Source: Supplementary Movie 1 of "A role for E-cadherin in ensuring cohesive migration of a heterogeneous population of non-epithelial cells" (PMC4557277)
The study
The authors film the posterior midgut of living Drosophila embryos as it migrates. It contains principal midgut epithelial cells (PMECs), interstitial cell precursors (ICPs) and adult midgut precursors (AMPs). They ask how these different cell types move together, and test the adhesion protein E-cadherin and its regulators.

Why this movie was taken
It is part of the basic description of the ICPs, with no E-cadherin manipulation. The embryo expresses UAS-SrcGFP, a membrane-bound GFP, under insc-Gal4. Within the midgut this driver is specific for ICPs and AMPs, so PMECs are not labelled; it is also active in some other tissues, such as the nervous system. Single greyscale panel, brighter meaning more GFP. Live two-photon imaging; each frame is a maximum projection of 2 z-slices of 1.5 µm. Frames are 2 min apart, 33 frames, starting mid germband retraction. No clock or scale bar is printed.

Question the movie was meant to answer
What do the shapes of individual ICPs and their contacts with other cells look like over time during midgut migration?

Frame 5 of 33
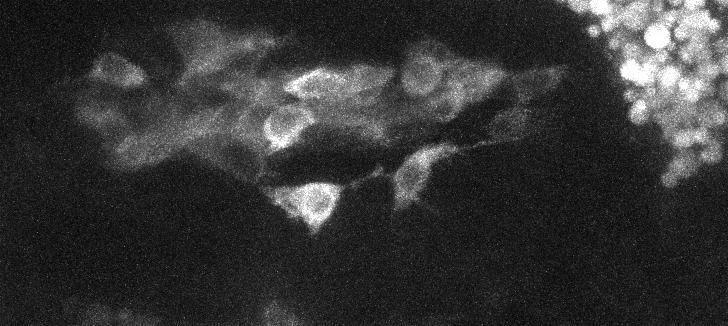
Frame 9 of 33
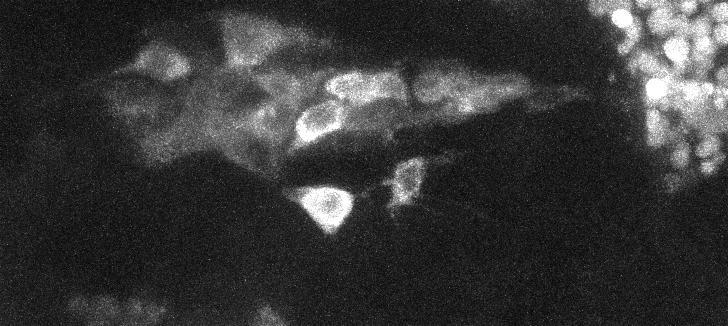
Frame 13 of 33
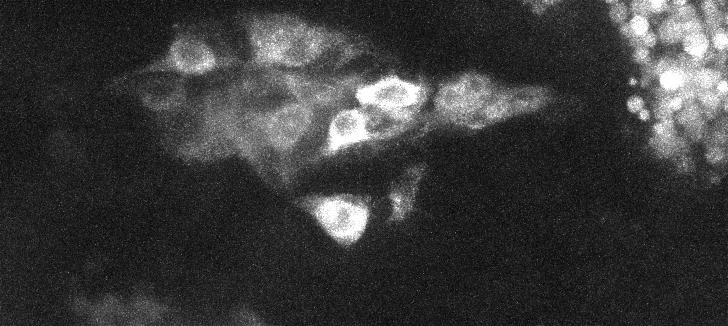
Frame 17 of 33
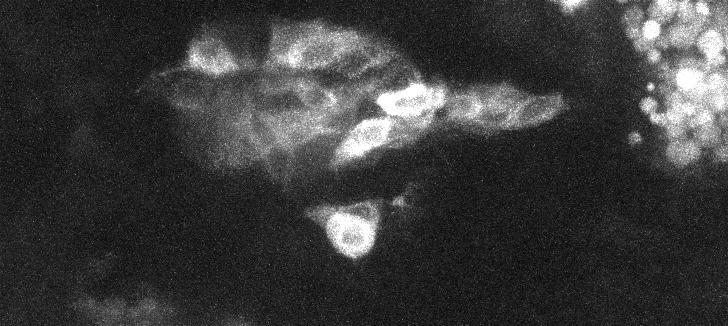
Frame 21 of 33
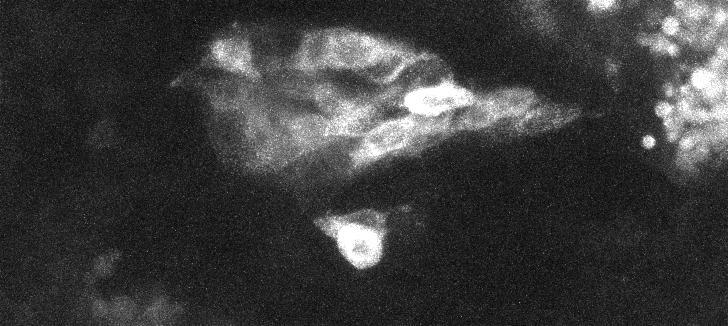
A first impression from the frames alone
The bright isolated cell may still be tethered to the cohort from behind. The notes call this cell isolated and follow only its forward process. At about frames 7-13 the dim lower edge of the cohort is drawn into a point that ends at, or very near, this cell's upper rear corner. The point then lags, staying roughly above the slow cell while the bright ICPs and the rearmost cell move on. Faint streaks fan from the group into this corner (clearest about frames 13-19), and it blurs as the cohort passes. This looks like a sheet or bundle of dim processes stretched between a slow cell and a fast group. If so, the cell could be a drag point, or a cell peeling off slowly, and its broad tail would be a contact zone. That the contact is real is inference, because the corner is dim and the slab thin.

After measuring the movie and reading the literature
A dim corner lags near a slow cell
In one movie of migrating fly gut precursor cells, one dim pointed corner at the group's lower edge lags well behind its neighbours beside a slow bright cell, but no labelled link between the two was found and they later drift apart.

The tests that would settle a tether, a full z-stack and a laser cut, cannot be run here. The test that could be run in the pixels, a search for a labelled bridge, came out against it. Everything below rests on one corner in one movie.

The reader suspected that the bright isolated cell below the main group is still tied to the group by a dim corner at its rear, and might drag on it.

The corner is real. The dim lower edge comes to a point 8.5-17.5 px from the cell's tail in frames 5-13. The streaks are two converging outlines around a darker interior. The corner lags: 5.1 px per frame in frames 5-11 and 0.7 in 11-16, against about 6.5-8 for the rear sheet and bright ICPs. It does not follow the group, which was one of the reader's refutation tests.

The tie is weaker. The ridge across the gap is 1.9 +/- 1.2 grey levels over 12 frames, against 13.5 with a faint line added and 8-37 on the cell's real forward process. The test was poor in frame 9, frame 11 had one local peak, and flat or out-of-slab contact would escape it. Corner and tail move almost together in frames 5-11, as a contact or a shared substrate would allow; then the gap opens to 17-24 px. The tail lies ahead of the corner and moves faster, so it cannot be what holds the corner back.

I first read this as a cell pivoting on a foot held in a slow outer layer. A further check went against that. Only one of the two outlines tilts (56 to 40 degrees, noisy fit); the other stays near vertical and creeps at 1-2 px per frame along its length. In the rear window, rows 150 and 165 move at 8 px per frame, so the slowness is local. What remains is a slow patch of one or two dim cells crowded from behind. What holds it is unknown; unlabelled PMECs are a guess. The tissue also slides through the focal plane, which may account for part of the effect.

The paper shows this field in Fig. 1c and says these cells constantly make and break contacts, but marks only the forward process. Figs 2 and 3 and Supplementary Figs 1 and 3 do not show the corner over time. A review describes ICPs and AMPs as attached to PMECs and carried along. A locally lagging corner is therefore a small new example. No other opened movie labels these membranes alone. Timing is uncertain (about 40 s or 2 min per frame), so rates are per frame.

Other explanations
(1) Brief contact between corner and tail in frames 5-13, then lost (peeling off). For: gap 8.5-17.5 px, nearly equal speeds in frames 5-11, both slow after frame 11, gap then widens. Against: no labelled bridge; a shared slow substrate would also give equal speeds. Decisive tests (full z-stack, laser cut) cannot be run here; flat or out-of-slab contact is not excluded. About 20%.
(2) Lasting tether with the isolated cell as a drag. Against: geometry, no bridge, gap opens. About 5%.
(3) Projection/focus: an oblique boundary crossing a thin 2-slice slab looks like a fixed corner. For: vertical slide, front cell lost from focus, weak and jumping outline tracks, no clean pivot. Against: right outline followed over 13 frames with small fit residuals (0.2-1.6 px). About 25%.
(4) Noise or compression: rejected; the corner is followed in 12 consecutive frames (5-16).

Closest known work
PMC4557277 (opened, source; nearest): same cells, same field, making and breaking of contacts stated. Left as new: only the description of one slow corner beside one slow cell, with rates. 
PMC9281564 (opened, review): ICPs and AMPs delaminate from the PMEC layer, stay attached and are carried along; no live lagging corner in passages read. 
PMC4365492 (opened): midgut migration on visceral mesoderm, wedge-shaped front and protrusions; passages read concern the front, not rear attachments. 
PMC5862898 (abstract only): carcinoma clusters joined by membrane tethers that need E-cadherin; no such strand is shown here.

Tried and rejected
My own pivot and slow-layer reading was narrowed after a check: only 1 of 2 outlines tilts, poorly fitted, and the lower edge is not slow in the rear window. Template tracking of the corner (about 3.1 px/frame, like the isolated cell) was discarded because its box includes the bright tail. Connection thresholds (mostly 42-48 against background 27-31) suggested a link but the cell's own haze reads about 39-41 at 10 px. A check failed; a check was unreadable. The first positive-control statistic in a check was too noisy. Phase correlation of the lower margin was unstable. Tail-tip picks for the lower bright ICP jumped between structures and were not used, so no count of other lagging rear tips is given.

